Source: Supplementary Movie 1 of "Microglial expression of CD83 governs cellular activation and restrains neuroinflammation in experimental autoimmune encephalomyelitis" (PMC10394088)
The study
The authors examine where and when microglia, the resident macrophages of the central nervous system, express CD83, and what happens when it is deleted, using mice with a model of autoimmune neuroinflammation and cultured microglia.

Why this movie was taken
It is part of the basic description of the culture system used to test stimuli. Primary microglia from mouse brain were grown on coated plastic with M-CSF and TGF-β for about a week. This culture is described as steady state; no stimulus is mentioned. Genotype and exact culture day are not stated for the movie. It is a single greyscale transmitted-light view (it looks like phase contrast) with no fluorescent marker. One image per minute for 28 min, played at 5 frames per second; the clock is at bottom left, and in the first frame two time labels (-1m00s and 0m00s) overlap. The white arrow marks one cell picked out by the authors. No scale bar.

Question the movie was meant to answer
What do cultured microglia, and the arrowed cell in particular, do over about half an hour without added stimulus?

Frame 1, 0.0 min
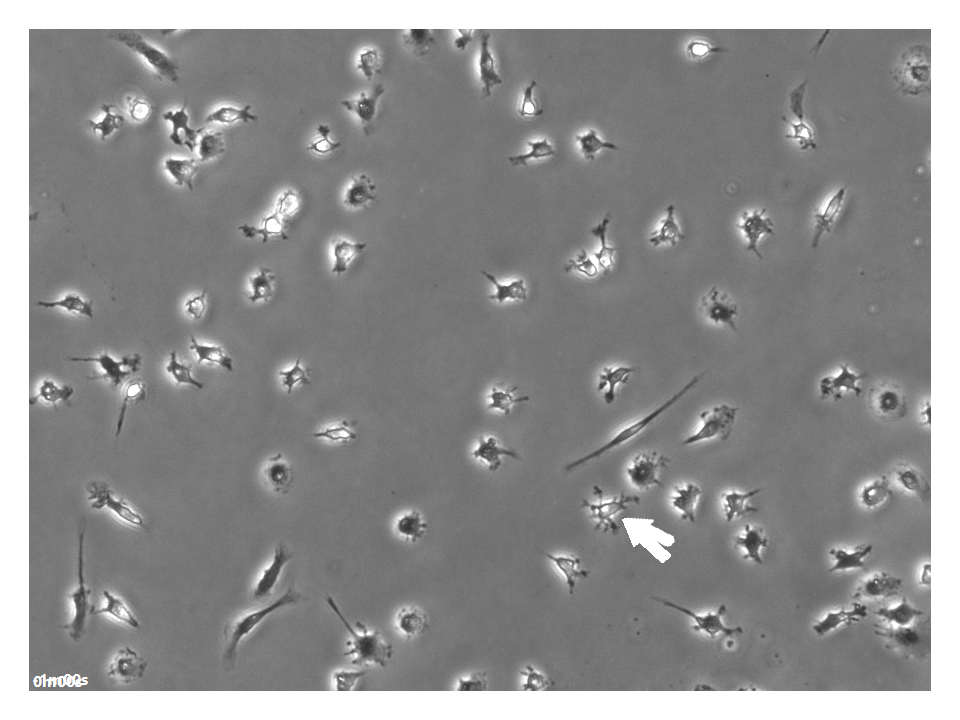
These are primary mouse microglia, the brain's resident macrophages, kept alive by M-CSF acting through CSF1R, while TGF-β helps hold them near a homeostatic state. In the intact brain, microglia keep their cell bodies largely in place and sample their surroundings by extending and retracting fine processes, driven by actin turnover and adhesion. On coated plastic, without neurons or astrocytes, they usually branch less and often crawl. The movie asks how much of this probing, shape change and migration continues over half an hour with no added stimulus. Phase contrast reports shape and thickness, so CD83 level and activation state cannot be read here.

The population is sparse and mixed. Many cells carry several short processes with knobbly or ruffled ends; others have stretched into bipolar spindles, and some have spread into flat discs around a thick, dark centre. A few are rounded and phase-bright, so they are thick and weakly spread; they could be detaching, dividing or dying. Most cells stand alone, though small groups touch. The arrowed cell has a small body with many short, branched processes pointing in all directions, so it shows no clear front or rear. That suits local probing, but one frame cannot show which processes are growing or retracting.

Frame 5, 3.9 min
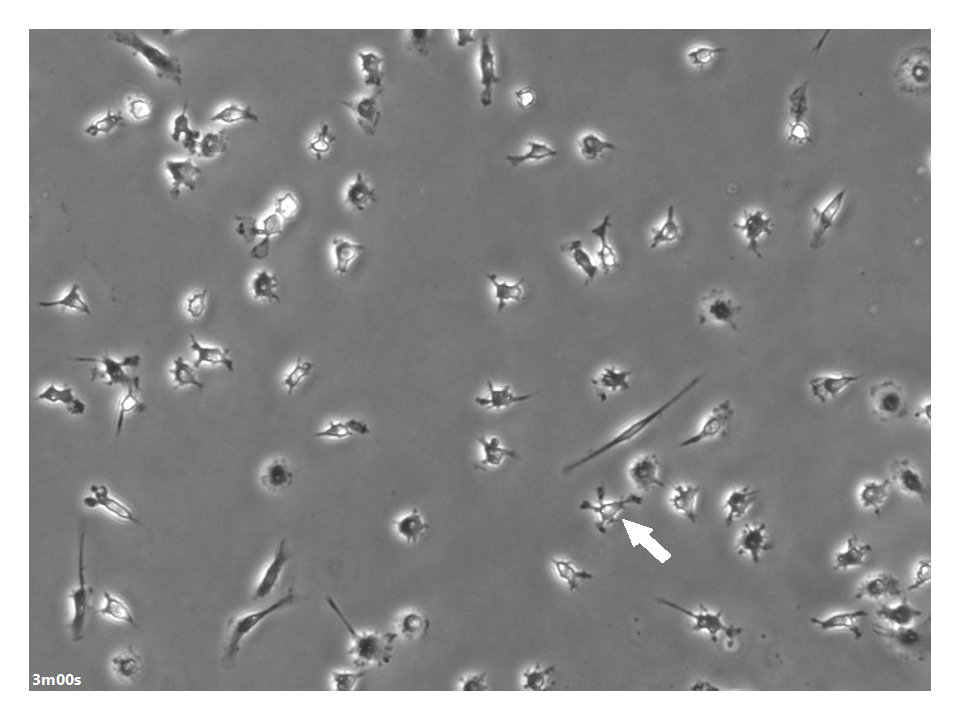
The microglia are remodelling their edges within minutes while most cell bodies stay put, so surveillance-like probing continues without added stimulus. The arrowed cell keeps its body in place but trades many fine projections for four or five clearer arms with knobbly, probably ruffling, tips. No arm dominates, so it is re-sorting its processes rather than polarising to crawl.

Neighbours change independently: one small cell extends a dark, ruffled end, another withdraws its tapered process and rounds up, and the long spindle cell hardly alters. This speed fits actin assembly at the tips and actomyosin-driven retraction, with adhesions forming and releasing; new gene expression would be too slow. The lack of coordination gives no sign of a shared directional cue, though factors in the medium could sustain activity in every cell without steering it.

At least two phase-bright cells flatten and spread, so their thick shape was not an end state, which makes death or detachment unlikely for them.

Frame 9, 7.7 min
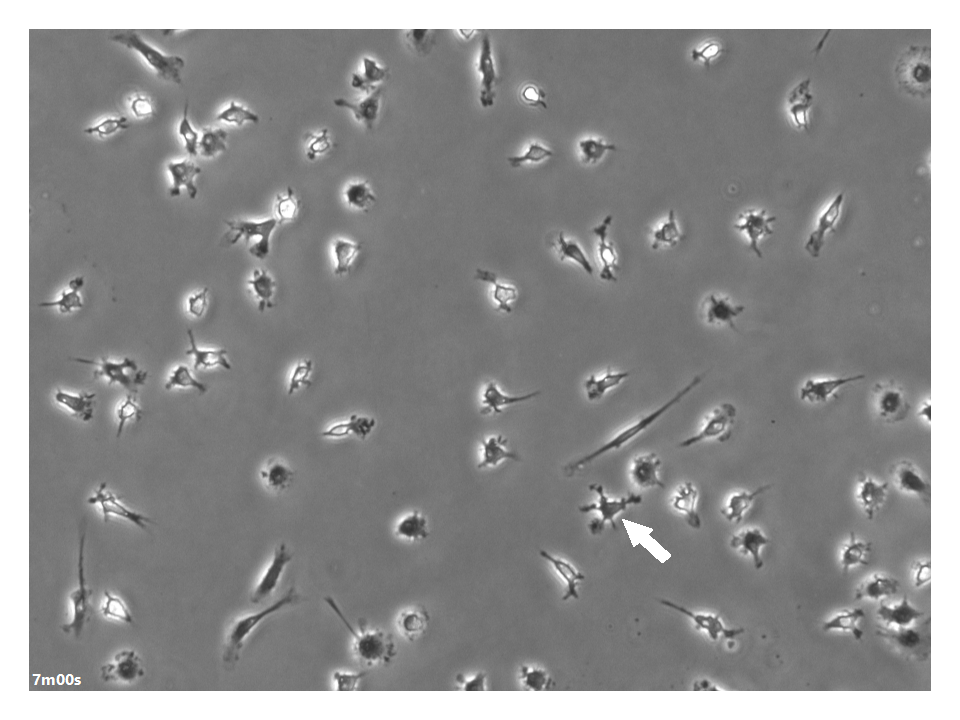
Some microglia are now polarising, with protrusion gathered at one end, while others keep probing in several directions. Between 3 and 7 min on the clock, a cell near the left edge concentrates its ruffles into one broad front opposite a smooth, blunt rear and shifts slightly forward, consistent with early crawling. At the upper right, a cell that already had a flat front draws its thick, phase-bright body toward it by more than half a body length, the clearest crawling step so far. Another microglial cell keeps its long tail, withdraws a side process and builds a new knob-tipped one. The cell just below the arrowed one stretches from a compact, branched shape into a spindle. Probably Rac-driven branched actin pushes the ruffles out, while Rho-driven myosin contraction pulls in the losing processes, though neither is visible here.

The arrowed cell stays in place and retains most of its arms, with its tips still reshaping and its body looking darker, so perhaps flatter. Its arms therefore outlast the changes at their ends, probably because adhesions or microtubules stabilise the shafts. These separate choices, made by cells in the same medium, still give no sign of a shared directional cue.

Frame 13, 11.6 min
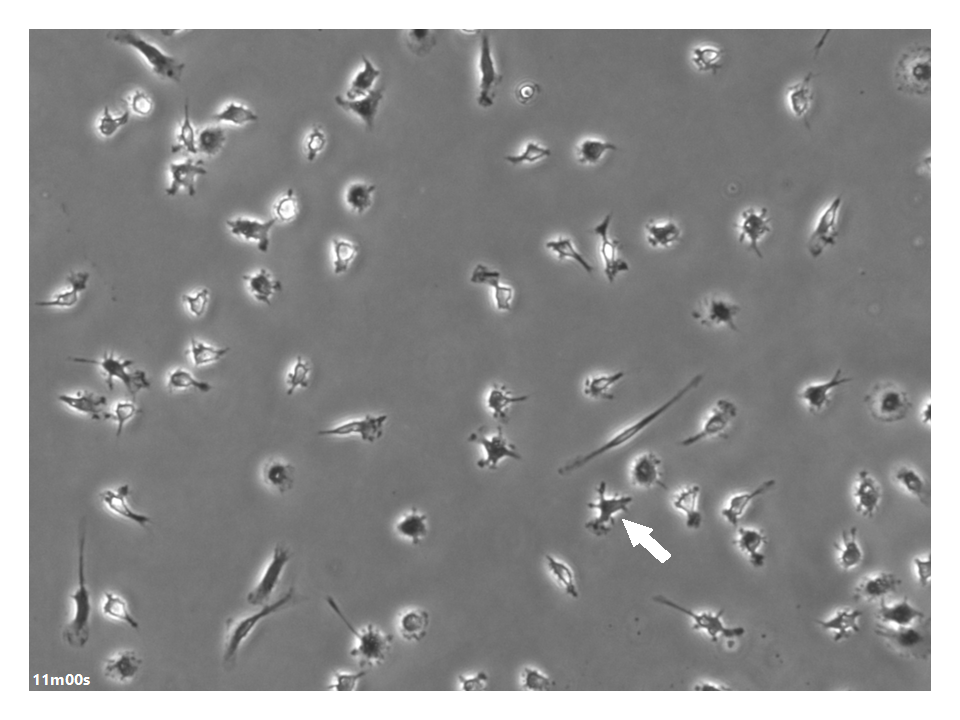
The microglia keep switching between polarised and multipolar shapes, and polarity lasts longer in some cells than in others. The cell near the left edge holds its direction: its ruffled front advances almost to a neighbour while its blunt rear is drawn into a taper, strengthening the case for crawling. In contrast, one of two close neighbours at mid-field shortens its long process by about a third and surrounds a compact body with short projections, while the other enlarges its arms. A cell in the upper left cluster withdraws its far tail and builds a process toward a rounded neighbour; this could be contact sampling or chance.

The arrowed cell remains in place but shortens its left arm and gathers into a more compact star, most clearly after 9 min. So only some of its arms now outlast the changes at their tips. Probably adhesion loss lets myosin pull an arm in, freeing actin and membrane for protrusion elsewhere. Body displacement remains small in most cells.

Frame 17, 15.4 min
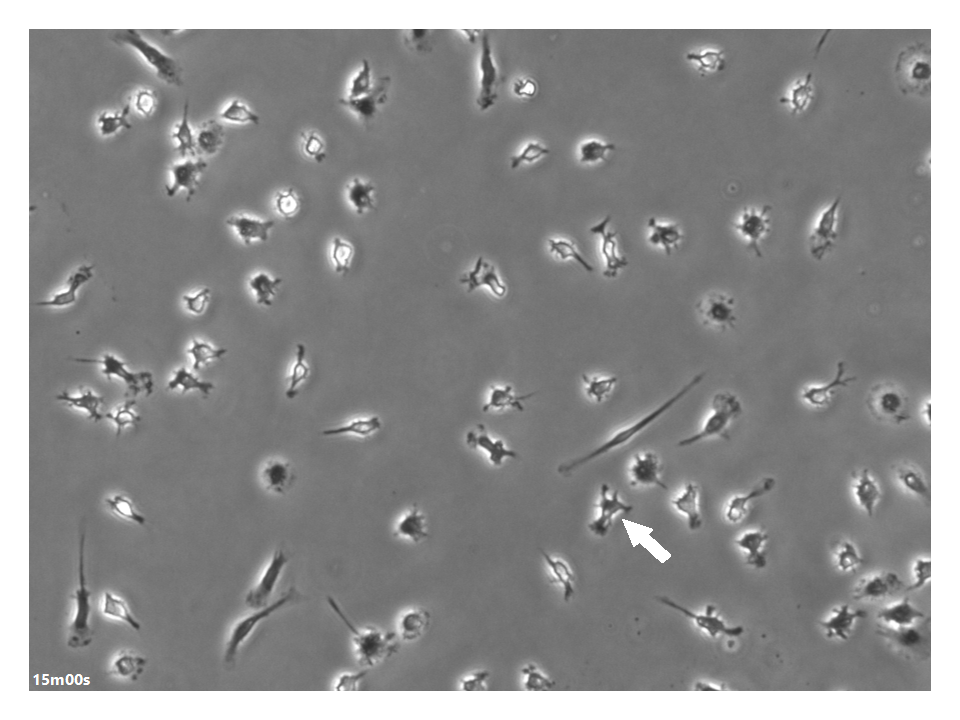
Single microglia are now passing through different steps of crawling, and polarity proves easy to lose. Near the centre, a cell that had a ruffled front joined by a thin neck to a thick, phase-bright body draws the two together. Its rear shrinks and smooths from 12 min on the clock while the neck stays thin; by 15 min the neck has widened, the rear has slimmed and the front has split into several arms. Probably myosin contraction squeezed the rear contents forward while front adhesions held.

A compact cell to its left stretches into a bipolar spindle, mostly after 12 min, whereas a tailed cell below it loses its broad ruffles and becomes a narrow spindle. The left-edge crawler also seems to have broken its front into short arms, so its polarity was transient.

The arrowed cell pulls in its left-side arms and narrows between an upper arm and a lower lobe, still without travelling. In the upper left, the process near the rounded neighbour shortens with no sign of engulfment, fitting brief sampling or chance.

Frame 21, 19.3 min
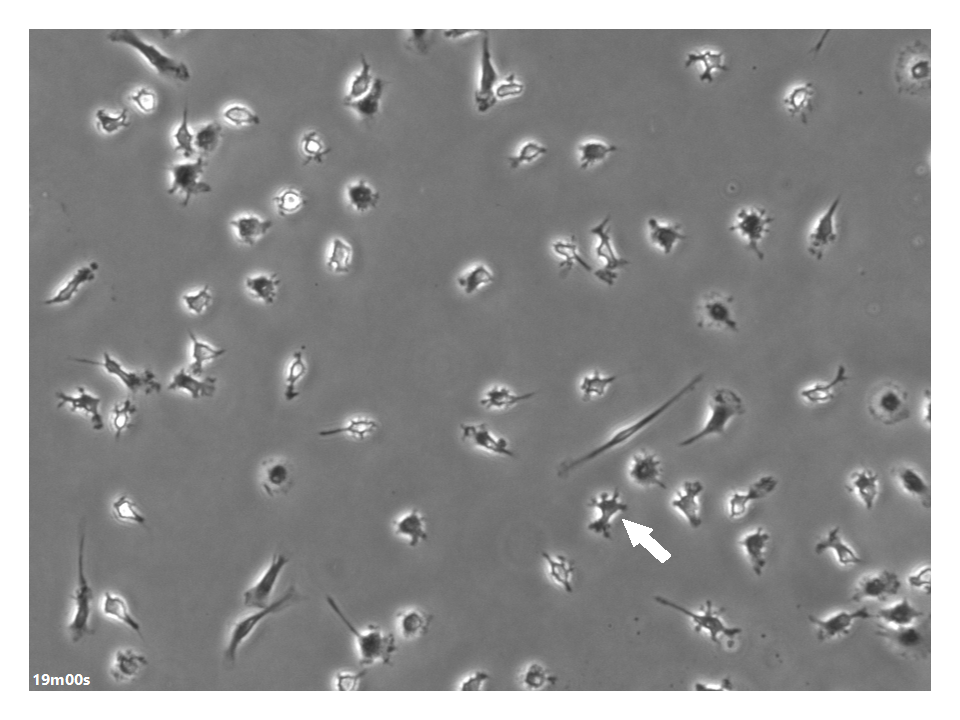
The arrowed microglial cell has rebuilt its processes: the narrow, two-lobed shape opens into a star of short, knob-tipped arms, mostly by 17 min on the clock, with the body still in place. Its earlier compaction was therefore reversible and not a step toward migration. Probably actin and membrane freed by retraction fed new protrusions, although neither pool can be followed here.

Near the centre, the cell that had been drawing in its phase-bright rear finishes doing so by about 17 min, then loses its spread arms and becomes compact. Its thick body now sits about where its front had been, at least one body length from its place at 11 min, so rear contraction completed a real crawling step. Whether another step follows cannot yet be told.

Other cells make opposite choices. One at the upper right branches out, while a cell to the right of the arrowed one enlarges the ruffled end of its single process. A rounded cell at the top elongates toward a spindle-shaped neighbour and comes close to touching it, which could be contact sampling or chance.

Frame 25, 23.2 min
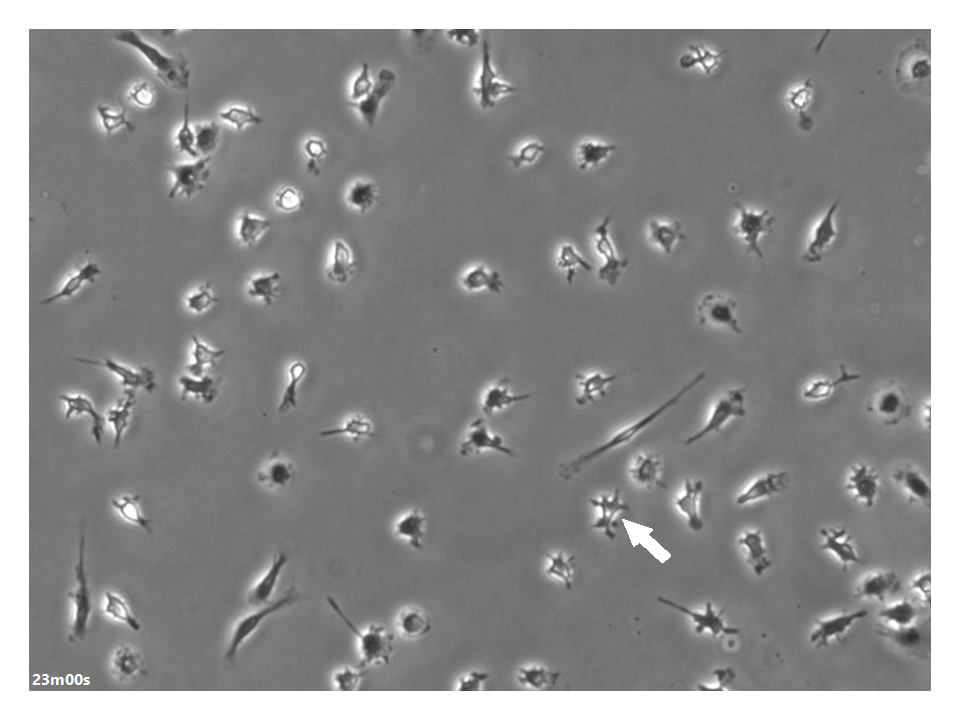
Several compact microglia break symmetry by putting out one dominant process, and another completes a crawling step. To the right of the arrowed cell, a microglial cell with a ruffled front still trails a thick, phase-bright rear at 21 min on the clock; by 23 min the rear has been drawn into a taper and the thick body has moved forward by about its own length. Probably myosin contraction and rear adhesion release did this, repeating the sequence seen earlier near the centre.

At least three cells near the top of the field grow a single dominant arm, each in a different direction, again giving no sign of a shared directional cue. One of them, at the upper right, had earlier drawn its body the other way and now builds its front on its former rear side, so polarity can reverse. The broad-fronted cell beside the long spindle narrows its ruffled fan, while two rounded upper-left cells stay thick and phase-bright.

The arrowed cell keeps its rebuilt star, with slimmer, clearer arms and no displacement, which fits local probing. The formerly rounded cell at the top now flattens against its spindle-shaped neighbour, so contact appears made, though its function stays unknown.

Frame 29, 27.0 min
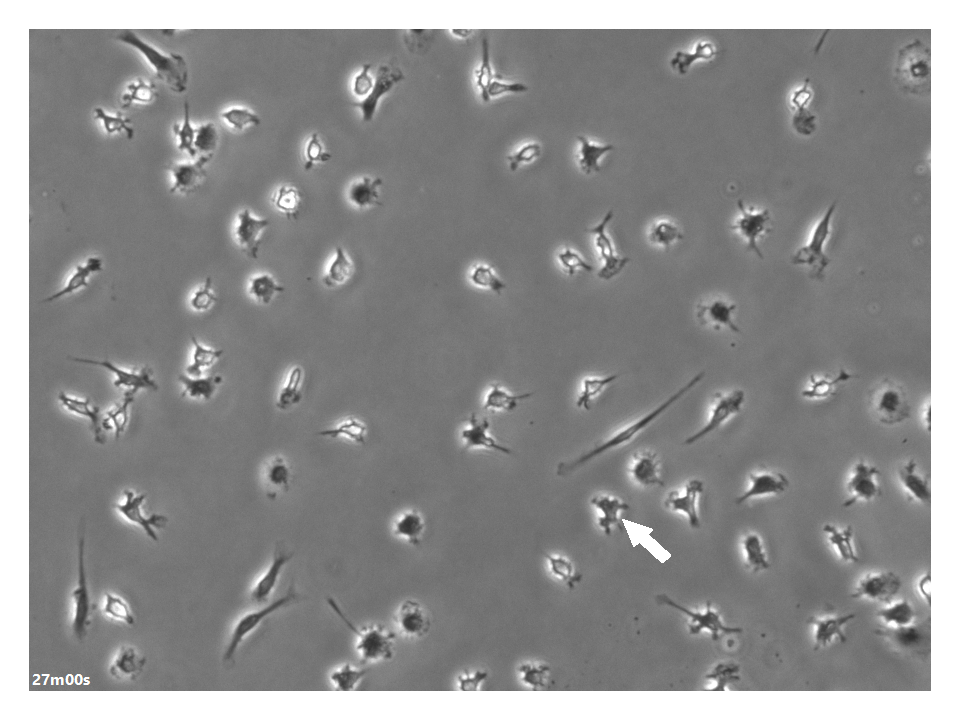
The microglia keep cycling between probing, spreading and partial crawling, and rounding again proves reversible. A thick, phase-bright cell at the lower left puts out several branched arms and flattens, mostly by 26 min on the clock, while two rounded cells in the upper left extend short processes from their edges, so neither is likely to be dying.

Left of centre, another microglial cell repeats the rear-contraction step: its ruffled front broadens first, then the neck widens and the bright rear bulb slims, with little net travel so far. Probably the front re-adheres before myosin squeezes the rear contents forward. Near the top, most of the dominant arms persist and widen into ruffled fronts, and only a small cell in the upper left splits its arm in two, so these symmetry breaks are mostly holding. The cell pressed against the spindle at the top now sends a process away from it, which could be repolarisation after contact or chance.

The arrowed cell stays in place as its slim arms become thicker and blunter, perhaps as actin ruffles flatten onto the substrate. Across 27 min it has remodelled repeatedly without visible travel, which fits local probing, although its function and activation state remain unread.

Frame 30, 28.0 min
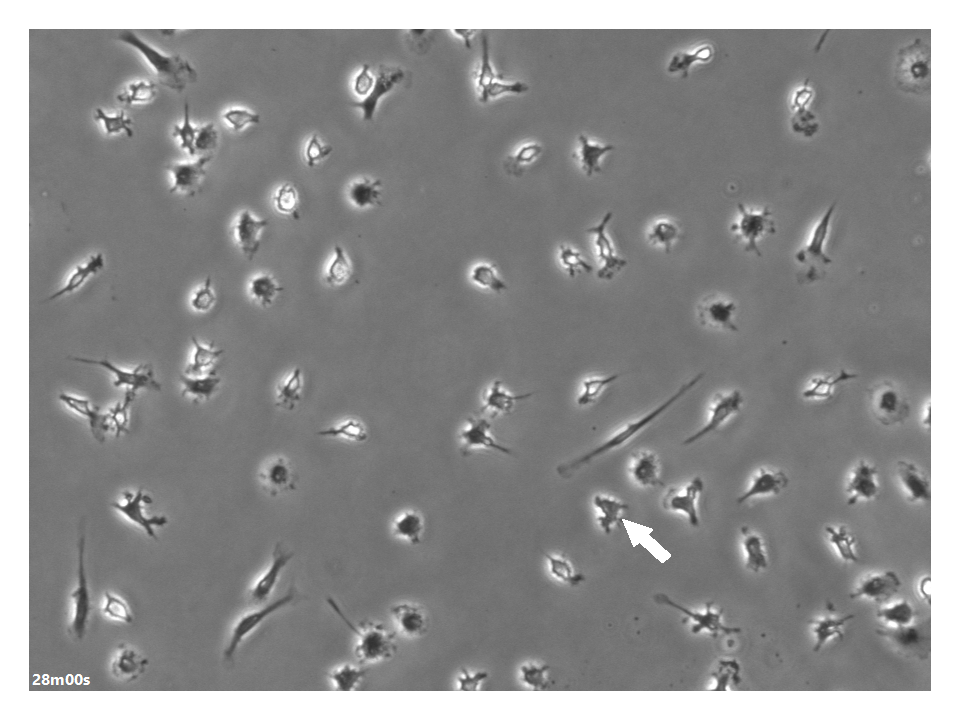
Even in this last single minute, the microglia keep remodelling their edges while cell bodies barely move, so the activity shows no sign of running down. The cell left of centre carries its rear-contraction step further: its smooth, bright-rimmed rear narrows to a taper as the front spreads into short projections, probably because myosin squeezes contents forward while front adhesions hold. A cell near the top does the opposite, gathering its rear into a smooth, phase-bright bulb, perhaps an earlier stage of the same cycle.

The left-edge crawler opens its branched front into a thin sheet that reaches or overlaps its neighbour. A flat, disc-shaped cell in the lower half shifts the ruffles around its thin fringe while its dark centre stays put, and a rounded upper-left cell puts out one knob-tipped process.

The arrowed cell stays in place with only small changes at its arm tips. Over 28 min it has probed and reshaped without visible net travel, so "steady state" here means continuous motility without added stimulus, not stillness. Whether this depends on CD83 cannot be judged.

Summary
Cultured microglia, kept alive by M-CSF and conditioned by TGF-β, remodel continuously without added stimulus. Actin-driven protrusion, myosin contraction and adhesion turnover probably power this, though none is visible here. Cells begin in mixed shapes (0 min), and by 4 min on the clock many have exchanged processes while their bodies stay nearly in place. By 7 min some polarise, including a left-edge cell that crawls about a body length before its front splits into arms (15 min). Other cells draw a thick, phase-bright rear into the front and so move by about one body length, near the centre by 17–19 min and right of the arrowed cell by 23 min. One at the upper right steps one way by 11 min, then builds a new front on the opposite side after 19 min. Several rounded cells spread or extend processes, so rounding alone did not mean death. Neighbours often make opposite choices, giving no sign of a shared directional cue. The arrowed cell goes from many projections to fewer arms (4–7 min), compacts into two lobes (15 min), rebuilds a star (17–23 min) and ends with shorter, blunter arms (28 min).

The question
Without added stimulus, the microglia probe, change shape and make occasional short crawling steps. Most bodies at 28 min still overlap their starting places; at least six have moved by about one body length, in different directions. The arrowed cell extends, retracts and rebuilds its arms without visible net travel, as the frames at 0, 7, 15, 23 and 28 min show. The movie answers clearly what the cells do, but only partly what it means. Shape change fits local surveillance, yet no target, uptake or marker is seen, so function, activation state and any role for CD83 remain unread. "No added stimulus" also does not exclude cues from the medium, coating or neighbours. One field, with no scale bar or matched stimulated comparison, gives no absolute speeds or effect sizes.

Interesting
First, several microglia push out a front and then empty a phase-bright rear into it, advancing about one body length before stopping or reversing. This may be a protrusion–contraction cycle whose direction is quickly lost. I am confident of the shapes, less of the mechanism: in human monocytes, ROCK inhibition lengthened the trailing end without slowing mean speed (PMC4848558), so contraction may matter more for rear release than for advance. Image labelled actin and myosin, and inhibit myosin II or ROCK.

Second, a long spindle and several flat discs, including one to its right, barely change outline amid restless neighbours, apart from small ruffles at their edges. They could be strongly adherent microglia, another microglial state or contaminating cells. The difference is clear, its cause unknown. Track cells, then stain them for IBA1, P2RY12 and astrocyte or fibroblast markers.

Third, some cells meet without separating: a cell at the top stays against its spindle-shaped neighbour from 23 to 28 min, two cells near the upper left stay pressed together from about 11 min, and the left-edge crawler reaches or overlaps a neighbour by 28 min. Yet the cell at the top then sends a process away from its neighbour, so repolarisation on contact is not excluded. In healthy brain, microglia largely keep separate territories, so culture may weaken avoidance. This is tentative, from few contacts. Test with longer movies, membrane labels and contact durations compared with chance.

